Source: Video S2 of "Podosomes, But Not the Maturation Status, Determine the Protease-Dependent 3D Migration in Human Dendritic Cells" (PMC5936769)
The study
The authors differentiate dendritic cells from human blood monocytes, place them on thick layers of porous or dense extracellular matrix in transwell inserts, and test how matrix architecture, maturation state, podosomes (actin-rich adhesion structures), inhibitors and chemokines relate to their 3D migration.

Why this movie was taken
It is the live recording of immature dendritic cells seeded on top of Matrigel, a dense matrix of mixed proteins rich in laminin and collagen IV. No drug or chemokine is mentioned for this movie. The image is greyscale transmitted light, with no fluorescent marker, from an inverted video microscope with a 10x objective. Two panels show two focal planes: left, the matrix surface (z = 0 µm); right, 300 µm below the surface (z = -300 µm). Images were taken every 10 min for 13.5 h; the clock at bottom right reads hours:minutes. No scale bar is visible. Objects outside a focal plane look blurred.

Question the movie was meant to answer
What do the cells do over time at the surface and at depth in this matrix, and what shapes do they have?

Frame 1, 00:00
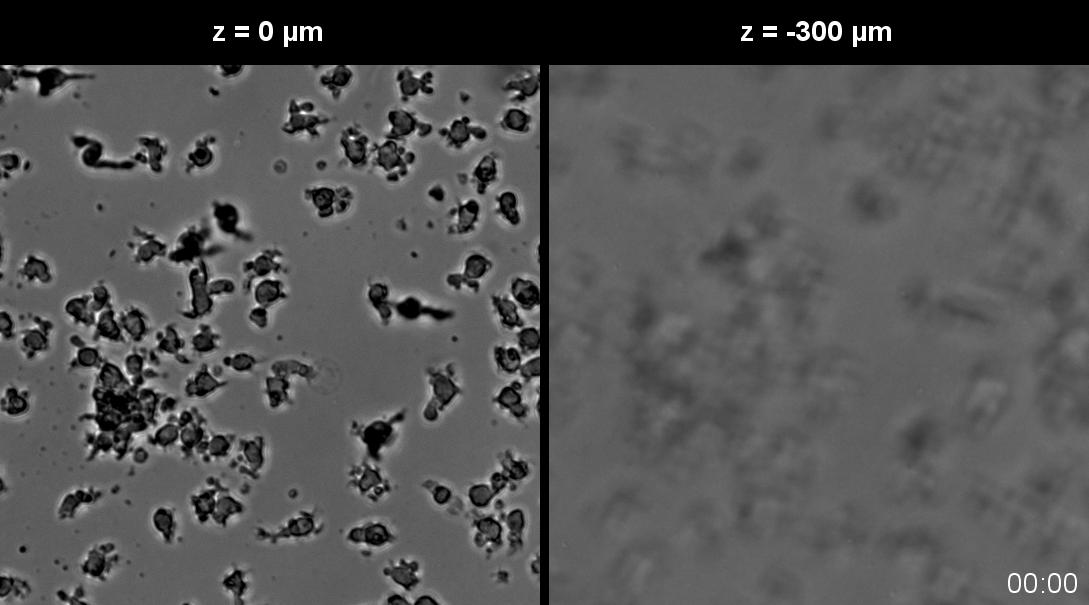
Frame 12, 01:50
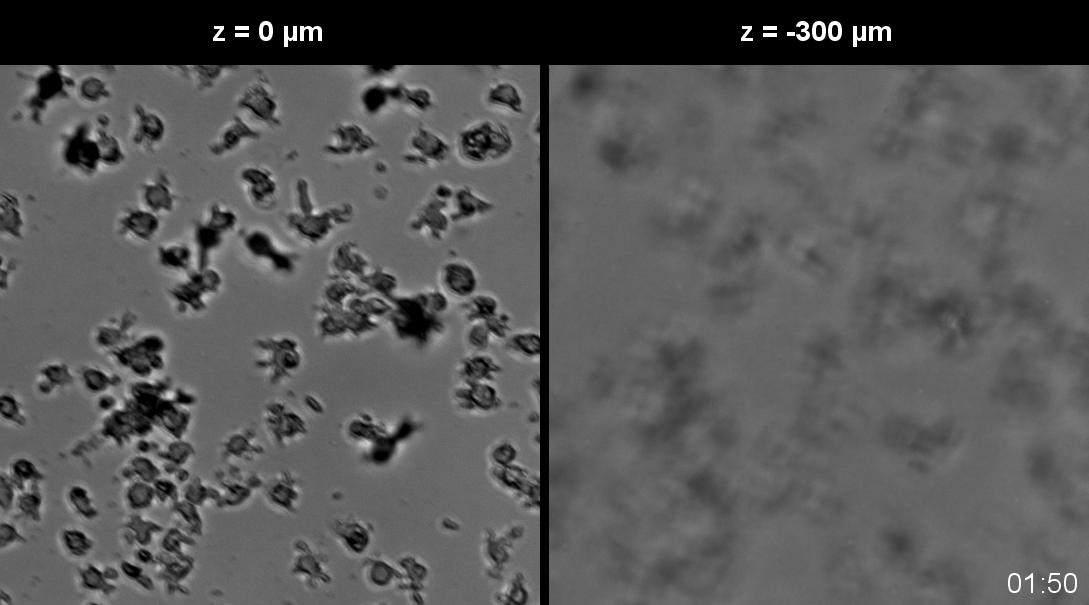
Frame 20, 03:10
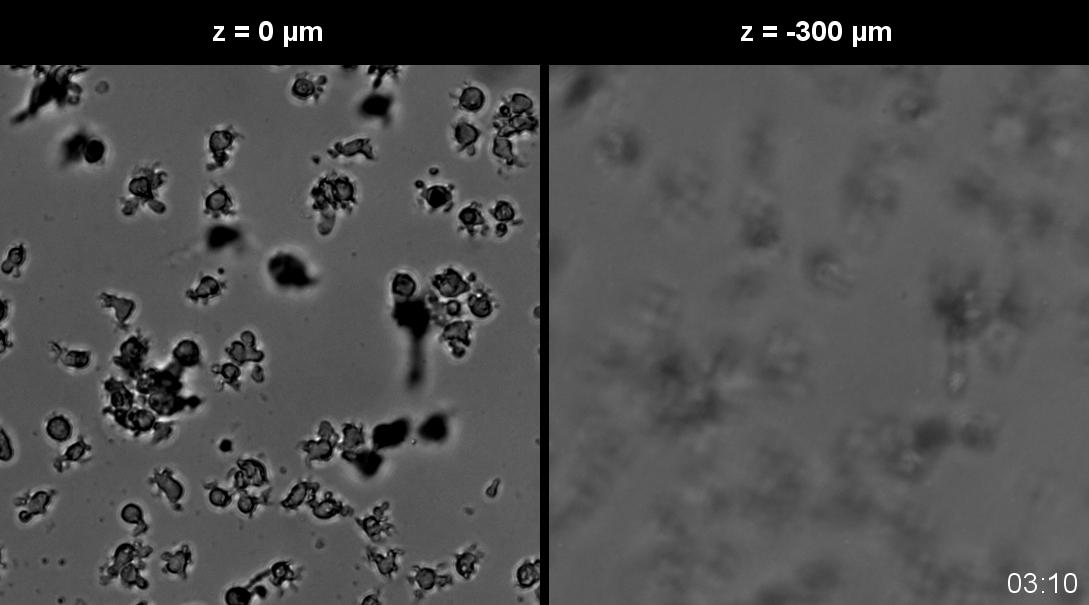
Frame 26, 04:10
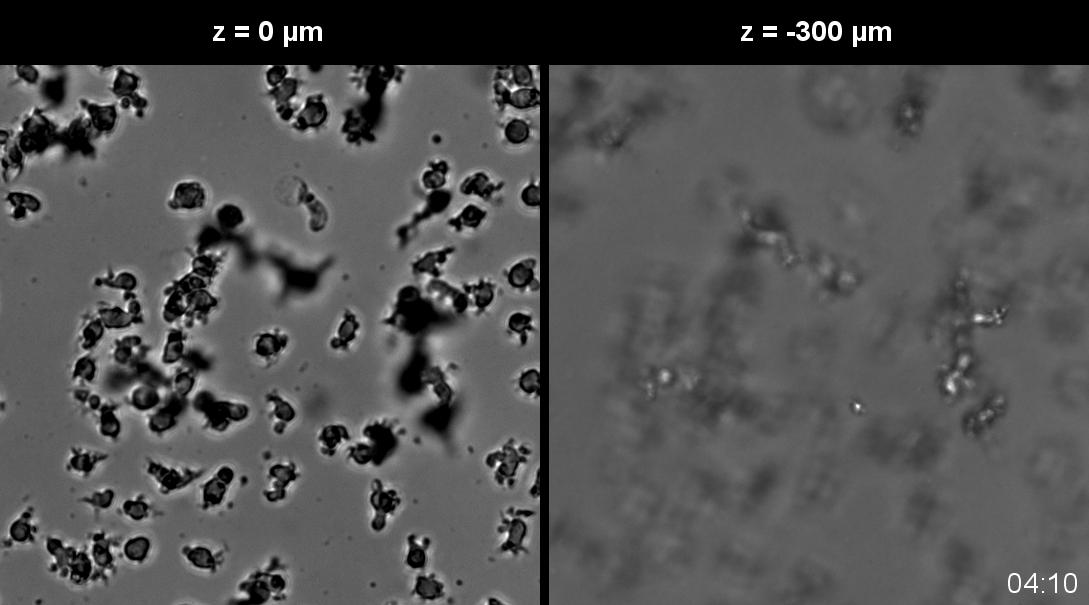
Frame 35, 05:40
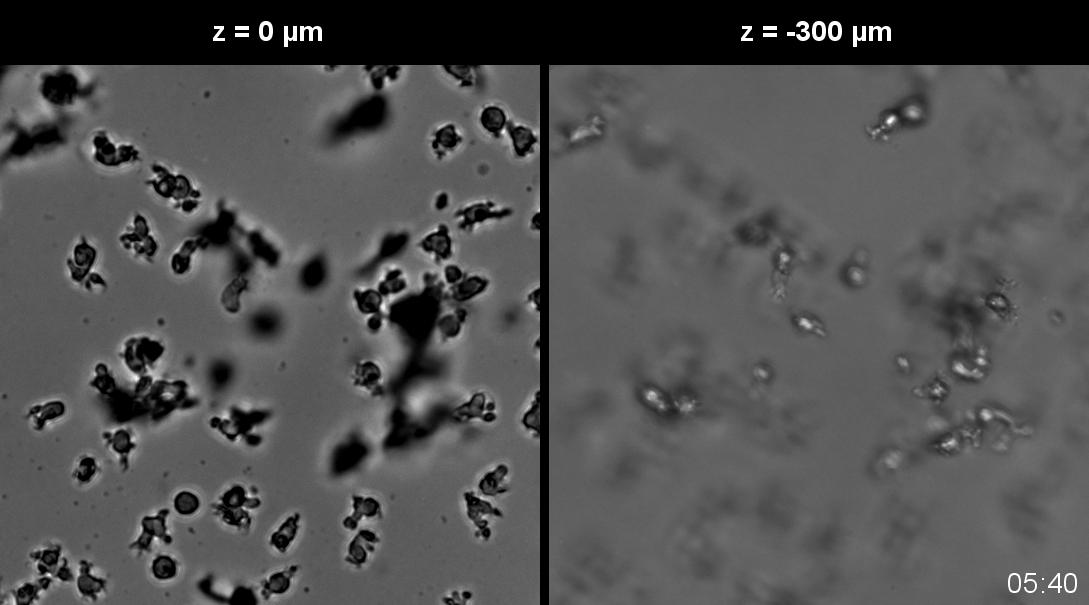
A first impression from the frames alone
Near-vertical descent: deep bodies appear almost straight below the first dark cells. Seen: the first refractile streaks and bodies at 300 µm (about 02:30 to 05:00) lie close to the lateral positions of dark cells already present at 00:00, and the entry file stays near one site until about 07:10. Once in focus at depth, cells stall, reverse and wander sideways. Inference: a nominal 300 µm descent with so little lateral drift needs a strong vertical bias, such as gravity, a gradient across the insert, a gel density or fibre gradient, or a pre-existing vertical defect. If the path were the same random search seen in plane, larger lateral scatter would be expected. The alternative is that the true depth is smaller than labelled.

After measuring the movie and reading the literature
Deep cells partly double images of shallower cells
In this one movie the first 'deep' dendritic cells sit under the early dark surface cells largely because both focal planes show the same bodies part-way down a few long-lived entry sites, so it does not demonstrate a straight 300 µm drop or a vertical force.

No test here can reveal the cause of direction: there are two planes, one field, no 3D tracks and no tilted or gradient-free control.

The first reader saw that the earliest deep cells lie under dark cells present at 00:00, and inferred a strong vertical bias.

The lateral match is real but modest. Near the three named cells lie 7 of 10 sharp deep peaks in frames 16-20 (p=0.046) and 39 of 84 in frames 27-32 (p=0.029); by the last frames it is 69 of 510, no better than chance. From frame 27 most peaks lie elsewhere.

Much of the early match is one body seen twice. In the same frame, 8 of 10, 32 of 50 and 58 of 84 deep peaks coincide with a dark surface-panel body (null medians 1, 3, 6; p<=0.001), best at zero time lag. At site B the same streak is dark in one panel and bright in the other. Even at 00:00 the deep panel carries blurred shadows of surface objects. The z-stacks explain it: below-focus bodies look dark and above-focus bodies bright, and cells focused near -270 µm still show at z=0. The early bright bodies are therefore above the deep plane. Edge softness suggests the first dark cells were already somewhat below the surface, but that gauge is rough. Drift exists too: about 50 µm for each of the two bodies followed.

What remains is long-lived entry. Ten dark sites covering 3.5% of the area hold 48% of dark area in frames 16-20 and 33-34% through frame 38, fading to chance by the end. The paper shows holes around these cells in Matrigel and discusses macrophage paths; macrophages have been filmed shuttling in Matrigel tunnels. That several cells share each hole is my inference.

Some measurements favour a bias. Isotropic simulation gives wider scatter (median 77-250 µm), and in-plane steps at depth, about 0.35 µm/min, look slower than the descent. The paper's mean depth at 6 h without chemokine is only about 80 µm, and about 230 µm with CCL5 below. So in-focus cells at -300 by about 6 h are either a selected fast tail, seeded well before recording, or directed. Selection of first arrivals and shared routes could also give steep paths. Passive gravity is unlikely, since LPS-matured cells stay on top. For cancer cells, active downward migration is published.

Verdict: observation partly confirmed, vertical bias undetermined, low interest.

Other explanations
1. True downward bias (gradient, self-made gradient, gel gradient). For: a crude isotropic persistent-walk simulation at 1-2 µm/min gave median lateral displacement of 77-250 µm for cells reaching 300 µm within 5 h, more than the ~50 µm drift of the two bodies followed; at 0.5 µm/min, or 1 µm/min from the surface, none arrived. Apparent in-plane step at depth is only 4.5-5 px per 10 min, about 0.35 µm/min, slower than the 0.7-0.9 µm/min that arrival by about 6 h would need. These count against my non-directional reading. Chemoattractant below raises iDC depth in Matrigel at 6 h from about 80 to about 230 µm (Fig 3C), so gradients can do this, but none is mentioned for this movie. Against: no tunnel guidance in the simulation, bodies not chosen blindly, two bodies only. About 30%. Passive gravity alone about 5%: mDC-LPS stay on top of Matrigel.
2. First-arrival selection with one-sided geometry. For: the no-chemokine mean depth at 6 h is about 80 µm, so cells in focus at -300 by about 6 h are extreme, or recording began well after seeding (time not stated). Not measured per cell. About 60% as contributor.
3. Crack or defect at B. For: B, C, D form a long-lived zone. Against: ten persistent sites over the field. About 15%.
4. Plane spacing much less than labelled. Against: surface-object contrast in the deep panel at frame 1 (0.77/1.10) resembles Video 3 gel at -300 (0.76/1.18), not -150 (0.56/1.82). For: arrival is early against Fig 3C. About 12%.

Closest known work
Nearest: PMC6706153 (opened, passages): mouse macrophages filmed digging tunnels in Matrigel and shuttling backwards and forwards in them. Same: self-made routes and reversals in Matrigel. Differs: macrophages leaving a tumour spheroid, no surface-to-depth view. Left as new: long-lived entry sites for human immature dendritic cells on a flat Matrigel surface, with sharing inferred only.
PMC5936769 (source, opened): same cells and gel; holes and infiltration shown, no trajectories.
PMC4594015 (opened, passages): review, macrophage mesenchymal migration is directed and creates paths. No entry sites.
PMC11195982 (opened, passages): cancer cells moving down in 3D gels over 14 days, attributed to active migration with self-generated gradients, gravity judged not the main cause. Same question, other cells.
PMC9234131 (abstract only): gradients in 3D DC chambers are often not verified.

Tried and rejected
Brightness-peak detector in the deep panel: fired on surface shadows (17-46 peaks per frame in frames 1-10); replaced by a sharpness detector thresholded on those frames.
Whole-panel correlation: the clock was included and early shifts were meaningless; clock masked later.
Window gradient as depth gauge: contaminated by neighbours; contour sharpness is better but rough and not monotonic.
Cell diameter for scale: too few isolated cells, so scale is an estimate.
Searches on gravity bias, tunnel reuse and self-made gradients: no direct dendritic-cell match.
First draft's 89% for frames 16-20 (8 of 9) is replaced by 8 of 10 with the fixed threshold.

